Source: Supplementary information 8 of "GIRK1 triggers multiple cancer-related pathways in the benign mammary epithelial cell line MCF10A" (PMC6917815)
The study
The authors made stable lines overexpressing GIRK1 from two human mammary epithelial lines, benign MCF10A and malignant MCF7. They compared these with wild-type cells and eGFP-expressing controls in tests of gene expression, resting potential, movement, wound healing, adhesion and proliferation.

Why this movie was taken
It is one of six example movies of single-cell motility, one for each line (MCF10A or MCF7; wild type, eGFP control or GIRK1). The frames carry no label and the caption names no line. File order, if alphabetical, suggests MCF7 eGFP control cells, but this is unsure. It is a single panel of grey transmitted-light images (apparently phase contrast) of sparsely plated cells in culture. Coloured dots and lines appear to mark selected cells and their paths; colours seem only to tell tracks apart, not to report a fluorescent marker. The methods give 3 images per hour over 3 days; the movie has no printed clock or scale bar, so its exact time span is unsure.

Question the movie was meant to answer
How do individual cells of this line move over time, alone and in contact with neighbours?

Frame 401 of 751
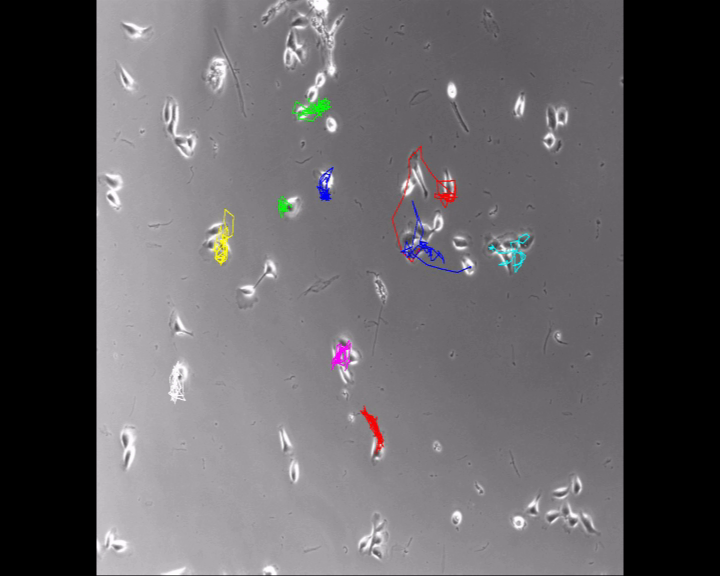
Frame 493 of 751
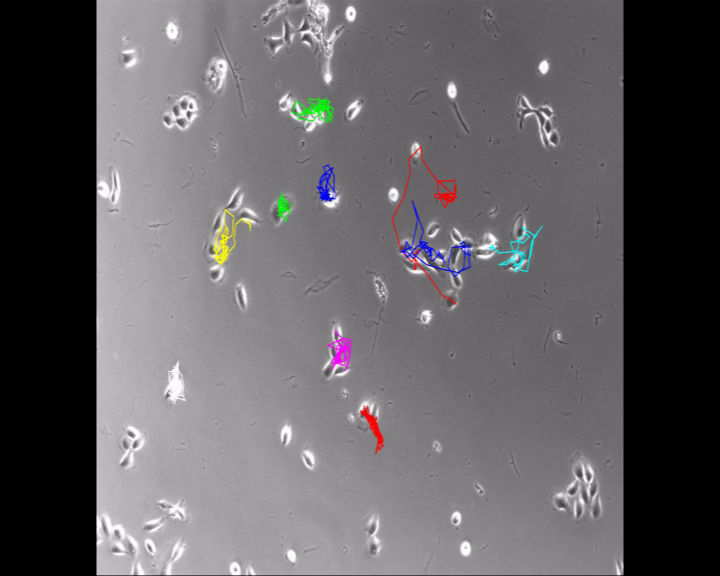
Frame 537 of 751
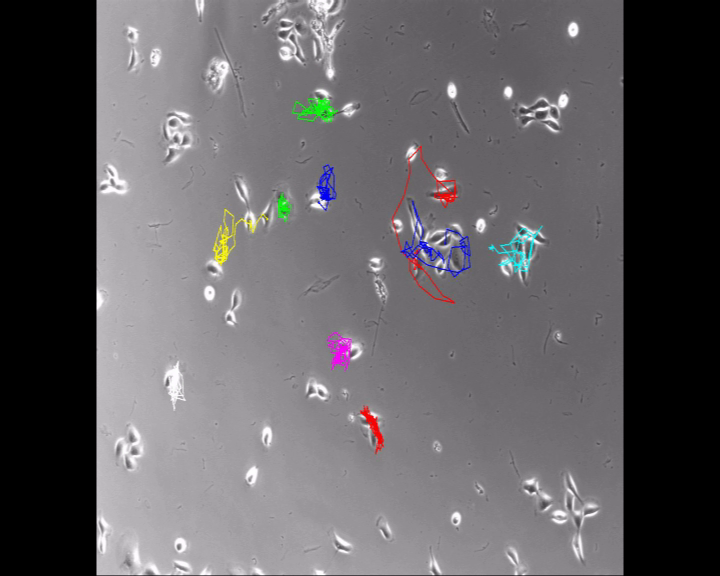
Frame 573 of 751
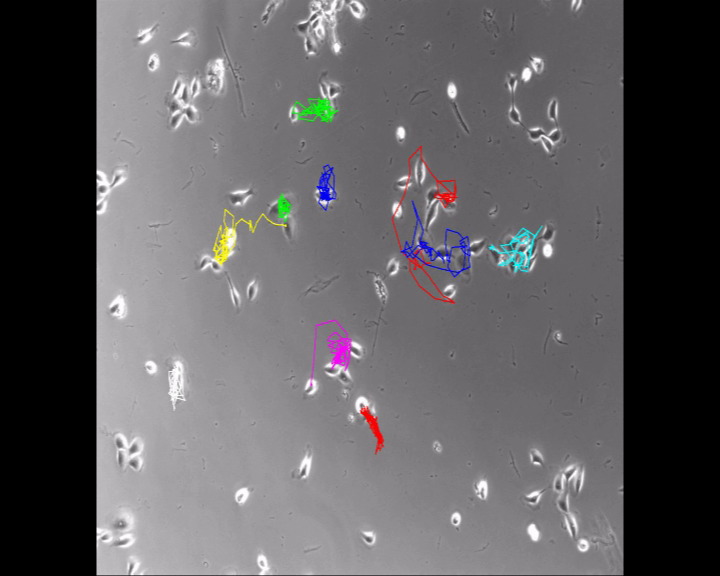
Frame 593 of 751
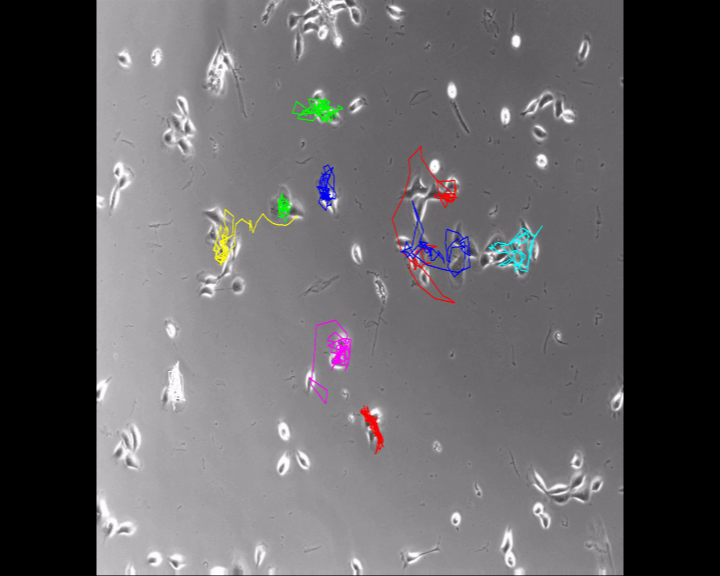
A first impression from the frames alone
Later cells repeatedly occupy the route opened by one tracked cell. Seen: the tracked cell just above the central group left it by 343, ran out to an apex and came down an arc to the central group by about 386-401. Afterwards cells lie on or beside this arc again and again: at its apex (about 408, 493, 536, 558, 679, 701) and on its descending limb (401, 472, 493, 515, 573, 601, 609, 701, 708). The tracked traveller also reached the apex by 679 and then turned down the same limb. The notes explain these visits only as exchange between groups. Established: epithelial cells can leave matrix on the substrate and respond to it. Inference: the first cell may have left an adhesive footprint that later cells follow, so traffic would carry a memory of earlier paths. The drawn track draws the eye to this arc, and nearby groups supply many cells, so chance occupancy must be excluded. A faint curved thread near here at 258 makes a pre-existing fibre possible too.

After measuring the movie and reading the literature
Cells return to ground another cell crossed earlier
After one breast epithelial cell wandered out along a new curved path, other cells kept visiting that strip for about the next 17 hours while equally near ground that no cell had crossed stayed almost empty, but the movie cannot show whether the first cell left anything behind.

What would prove a footprint, staining the dish or replating cells on it, cannot be done from a movie. The cause below is therefore inferred.

One tracked cell left a small upper group, went out to an apex and came down an arc to the central group between frames 331 and 389. The first reader saw cells on that arc again and again. That is real. The file holds 106 distinct images without drift, about 35 h at the published rate. The apex was empty in all 46 images before the passage and occupied in 20 of 50 after; the descending limb went from 0 of 46 to 30 of 50. The mirror apex stayed empty throughout. Ground crossed by the traveller kept a later occupancy of 0.14 to 0.20 out to 32 px from older territory, while never-crossed ground fell to about 0.025, or 0.04 on the same side. Within 8 px, same-side ground was as busy as the path.

It is less a route than a new outer edge of the colony's territory. Cells shuttle on parts of it, none clearly repeats the whole arc, cell shapes do not align with it, and the traveller seen at 679 is a second tracked cell.

Is it a habit? In this movie 7 of 10 excursions, the arc included, were later busier than nearby never-crossed ground; in MOESM9, 17 of 22. Single cells entered ground visited 4-10 images earlier about five times more readily than never-visited ground; the excess faded with age, and MOESM9 agreed.

Habit is not cause. Simulated cells merely drawn to home groups, some with reversal, also show a fading revisit bias, though smaller (ratio 1.5-1.9), and only 1 of 73 simulated excursions equalled the arc. These models were not calibrated. The bias is also present in time-reversed data and unclear for the few most isolated cells. Substrate memory is the leading reading at about 0.45; home attraction follows at 0.35. A visible fibre is unlikely: the curved thread was drifting debris and no line lies there.

The source paper's motility and velocity figures (4-7) and retrieved text do not mention it; the flower plots move all starts to one origin. The kind is known: MDCK cells use their own fibronectin and laminin footprints, MCF10CA followers use hyaluronan trails, HT1080 cells follow exosome trails. What remains new is a modest example of shared, re-used ground in a growing mammary culture of uncertain line.

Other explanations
1. Attraction to home groups plus reversal or persistent shuttling, no substrate change (0.35). For: it produces a fading revisit bias in simulation; visits return to groups. Against: effect too small in the models tried (1 of 73; ratio 1.5-1.9), though uncalibrated; different cells use the arc.
2. Directional preference of this cluster (0.15). For: the left is the gateway between two groups, already bridged inside the arc at 203-311; left-side never-crossed ground is busy close in (0.237), and an untouched lower-left sector reached 0.12-0.16. Against: further out, left-side never-crossed ground falls to 0.04; other excursions also tend to be revisited.
3. Pre-existing fibre, scratch or patch (0.05). The curved thread at 253-267 is drifting debris gone by 281; no line in the median image. An invisible adhesive patch cannot be excluded.
4. Drawn-track illusion or artefact: rejected; overlay removed, no drift, before/after and mirror contrasts hold.

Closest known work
Nearest: PMC8257581 (d'Alessandro 2021; passages opened): MDCK, Caco2 and a subset of RPE1 cells oscillate within their own footprint (fibronectin and laminin shown for MDCK), and a second batch moves freely on conditioned substrate. Same: re-use of crossed ground. Differs: isolated cells, patterned or conditioned substrate, causal tests.
PMC9091308 (Aaltonen 2022; opened): MCF10CA followers use hyaluronan- and vesicle-rich trails; trails less pronounced in MCF10A. Same: breast cells on a leader's path. Differs: malignant line, stained trails.
PMC7190671 (Sung 2020; passages opened): HT1080 cells follow exosome trails. Differs: cell type, labelled trails.
PMC10431708 (abstract opening only): fibroblast tracks guide cancer cells; heterotypic.
Left as new: only the example, unstained cells of a growing mammary culture re-using ground first crossed by another cell.

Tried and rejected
Median-background segmentation rejected, as the background held resident cells. First revisit test not matched for neighbour distance, replaced. A memoryless simulation without home attraction gave -0.005 to -0.008 but was too easy a null; replaced by home-attraction and reversal models, which do give some bias. Alignment along the arc not supported. MOESM10 segmentation discarded (23% covered at the start). MOESM3 excursion test ended in an error because no excursion qualified. A check gave no output and was rerun.

